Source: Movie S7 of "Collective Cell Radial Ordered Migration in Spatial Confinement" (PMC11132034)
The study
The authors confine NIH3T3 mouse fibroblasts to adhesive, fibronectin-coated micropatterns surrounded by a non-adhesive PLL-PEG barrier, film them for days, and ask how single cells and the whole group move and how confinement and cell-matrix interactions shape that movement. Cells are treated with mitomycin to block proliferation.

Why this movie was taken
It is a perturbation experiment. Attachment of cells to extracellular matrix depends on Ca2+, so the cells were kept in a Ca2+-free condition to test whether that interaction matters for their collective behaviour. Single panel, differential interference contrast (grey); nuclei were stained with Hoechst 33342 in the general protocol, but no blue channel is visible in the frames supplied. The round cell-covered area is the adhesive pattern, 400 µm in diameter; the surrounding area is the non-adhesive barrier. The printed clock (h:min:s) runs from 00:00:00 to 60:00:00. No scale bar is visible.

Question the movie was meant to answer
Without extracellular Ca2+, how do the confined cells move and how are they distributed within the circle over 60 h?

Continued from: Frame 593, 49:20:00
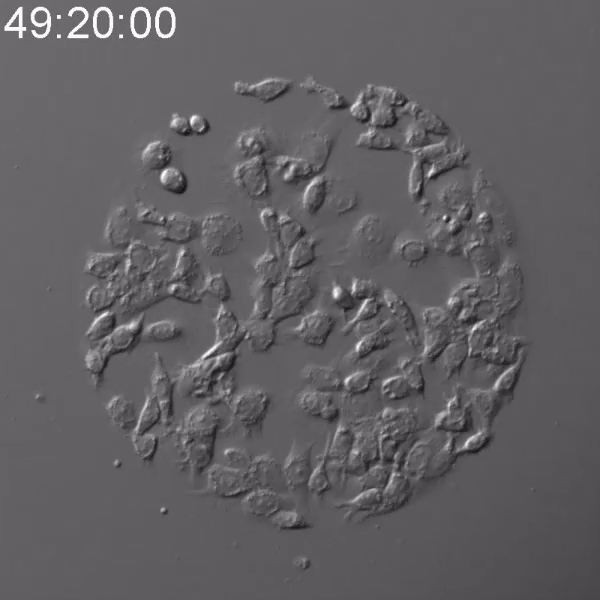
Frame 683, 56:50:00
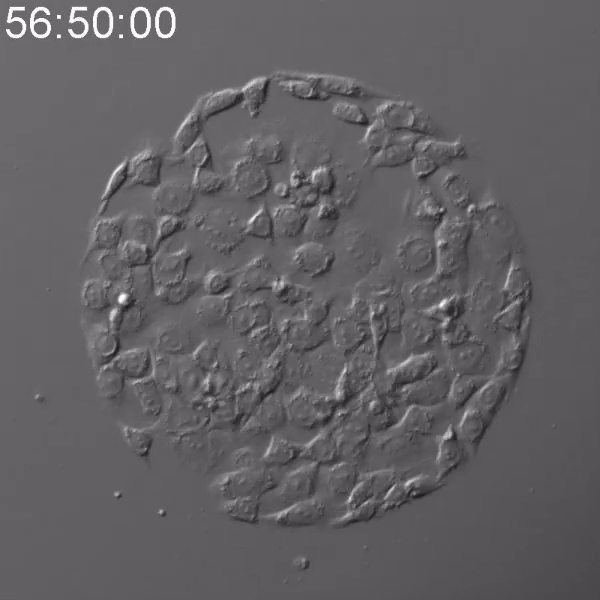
The fibroblasts recover much of their spread shape, reversing the long contracted phase even though external Ca2+ was removed. The recovery is gradual rather than a switch. Flat cells with ruffled margins already occupy parts of the lower interior at 50:40–52:20, thick spindles become steadily rarer, and by 56:50 discs with visible nuclei tile most of the centre and lower interior, so bare fibronectin shrinks chiefly to a strip below the top rim and a lower-left border gap. Movement keeps slowing with it, to about 12 µm/h by 54–56 h, as expected when broad, unpolarised cells also run out of free matrix. Larger footprints explain most of the refilling, perhaps through Mg2+-supported integrins, newly deposited matrix or growth of division-blocked cells; a few escaped divisions add to it.

At the upper left the divisions are now clear. The paired bodies elongate into two spread cells by 50:20. The rounded neighbour lengthens at 49:30, is two cells by 50:00, and both spread by 50:40. With the third cell, which never divides, three cells have become five. Cells there later link into a rim chain by 55:40, so edge guidance persists.

A cluster of small spheres in the upper interior at 55:40–56:50 may be blebbing or apoptotic. No shared rotation is evident.

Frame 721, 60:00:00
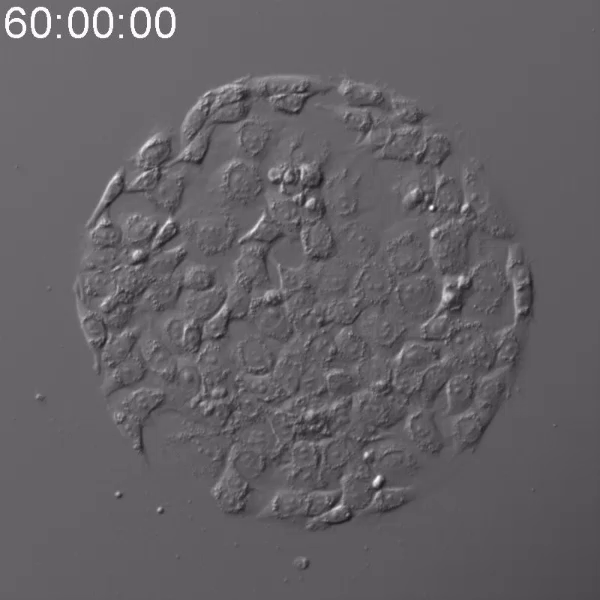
The fibroblasts extend their recovery rather than contracting again, so most end the 60 h flat, attached and slow: local movement is down to about 11 µm/h, well under half of its peak. Flat cells with ruffled margins close much of the bare fibronectin right of centre, probably gripping all round without a dominant front; several discs in the upper interior hardly move over three hours, fitting that idea. Spreading does not abolish traction. Left of centre, a cell stretches into a broad triangle with a concave edge at 58:00–58:20, which shortens by 59:00, and neighbours form a strand that joins the anchored triangular cell above by 60:00.

Edge guidance remains patchy: cells line the top border and a long one lies along the right rim, while the lower-right belt breaks open and the lower-left gap persists. The small spheres in the upper interior rearrange but remain, so they could be blebs or dead material stuck to living cells.

Over the whole movie, Ca2+ removal brings delayed contraction, fast and restless clustering and dispersal, then slow respreading, without sustained shared rotation. The cells also never gather in the middle. In the study's ordinary-medium movie on the same pattern, cells draw inward from about 24 h and by 40 h the central third is about three times as dense as the outer zone. The two films start from different layers, so the difference fits loss of Ca2+-dependent contact or grip but does not say which.

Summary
NIH3T3 fibroblasts move by gripping fibronectin through integrins, pulling with actomyosin and responding to neighbours and the island's edge. Removing external Ca2+ should weaken cadherin contacts; its effect on integrin grip is less certain, because Mg2+ alone supports strong attachment of these cells to fibronectin (PMC4094514). At 0 h the cells form a nearly continuous flat layer. They lengthen over the first 4 h, some lining the border, then contract from about 6 h, and by 7.5 h bare matrix separates narrow cells. Local movement nearly doubles, from about 15 to 27–28 µm/h, then declines steadily to about 11 µm/h at the end. For some 40 h the cells remain attached and motile, repeatedly gathering into strands, cords and clumps and dispersing again. Examples are the scattered cells at 21:10, the lower-right edge cord at 31:40–34:20, the clump that collapses by 39:40 and loosens by 40:20, and the edge belt at 42:40. Thick, contracted cells become rarer over the last 12 h or so, and by 60 h flat cells cover most of the island again. They do not restore the starting layer: many are discrete discs with granular, ruffled margins, and gaps remain at the rim. At least four cells very probably divide despite mitomycin, near 9:00, 9:40, 49:00 and 49:50, and probably another at 15:40; a few others fragment or swell, so cell number is not strictly fixed.

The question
Without external Ca2+, the fibroblasts keep moving but show no sustained shared rotation: over the first 48 h the net turn is under about 10°. Their distribution is patchy and changes over hours: gaps open and refill, clusters form and dissolve, and some cells follow the border without keeping a stable ring. There is also no lasting build-up in the centre. In the study's ordinary-medium movie on the same 400 µm circle, cells draw inward from about 24 h until the central third is about three times as dense as the outer zone, and their local movement is slower, about 18 µm/h at 6–12 h. The movie thus answers how cells move and where they lie: they stay spread over the island and rearrange locally, without the usual inward gathering. It does not show that lost matrix attachment causes this. Cadherins also need Ca2+, residual Ca2+ is unknown, the two films start from layers at different stages, and each is one island.

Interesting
1. The fibroblasts respread and slow after some 40 h of contraction. They may rely on Mg2+-supported integrins, deposit matrix, enlarge after division block, or regain Ca2+ from serum or dying cells. The respreading is certain, its cause unknown. Measure medium Ca2+, stain paxillin and new fibronectin, and replace the medium late with fresh Ca2+-free medium.

2. The central crowd of the ordinary-medium island never forms here, although the cells move faster. Inward gathering may need cadherin contacts that transmit pulling between neighbours, or a grip that spread cells regain only late. The contrast is clear, the mechanism is a guess. Block N-cadherin with Ca2+ present, separately vary Mg2+, and start both from the same layer.

3. Flat discs barely move while neighbouring spindles generally travel farther. Adhesion all round without a dominant front could stall migration. I am moderately sure of the association: one vacuolated spindle also drifts only about 100 µm in 23 h, and one disc grows a tail and becomes a disc again without leaving its place. Track shape against speed while imaging Rac activity and focal adhesions.

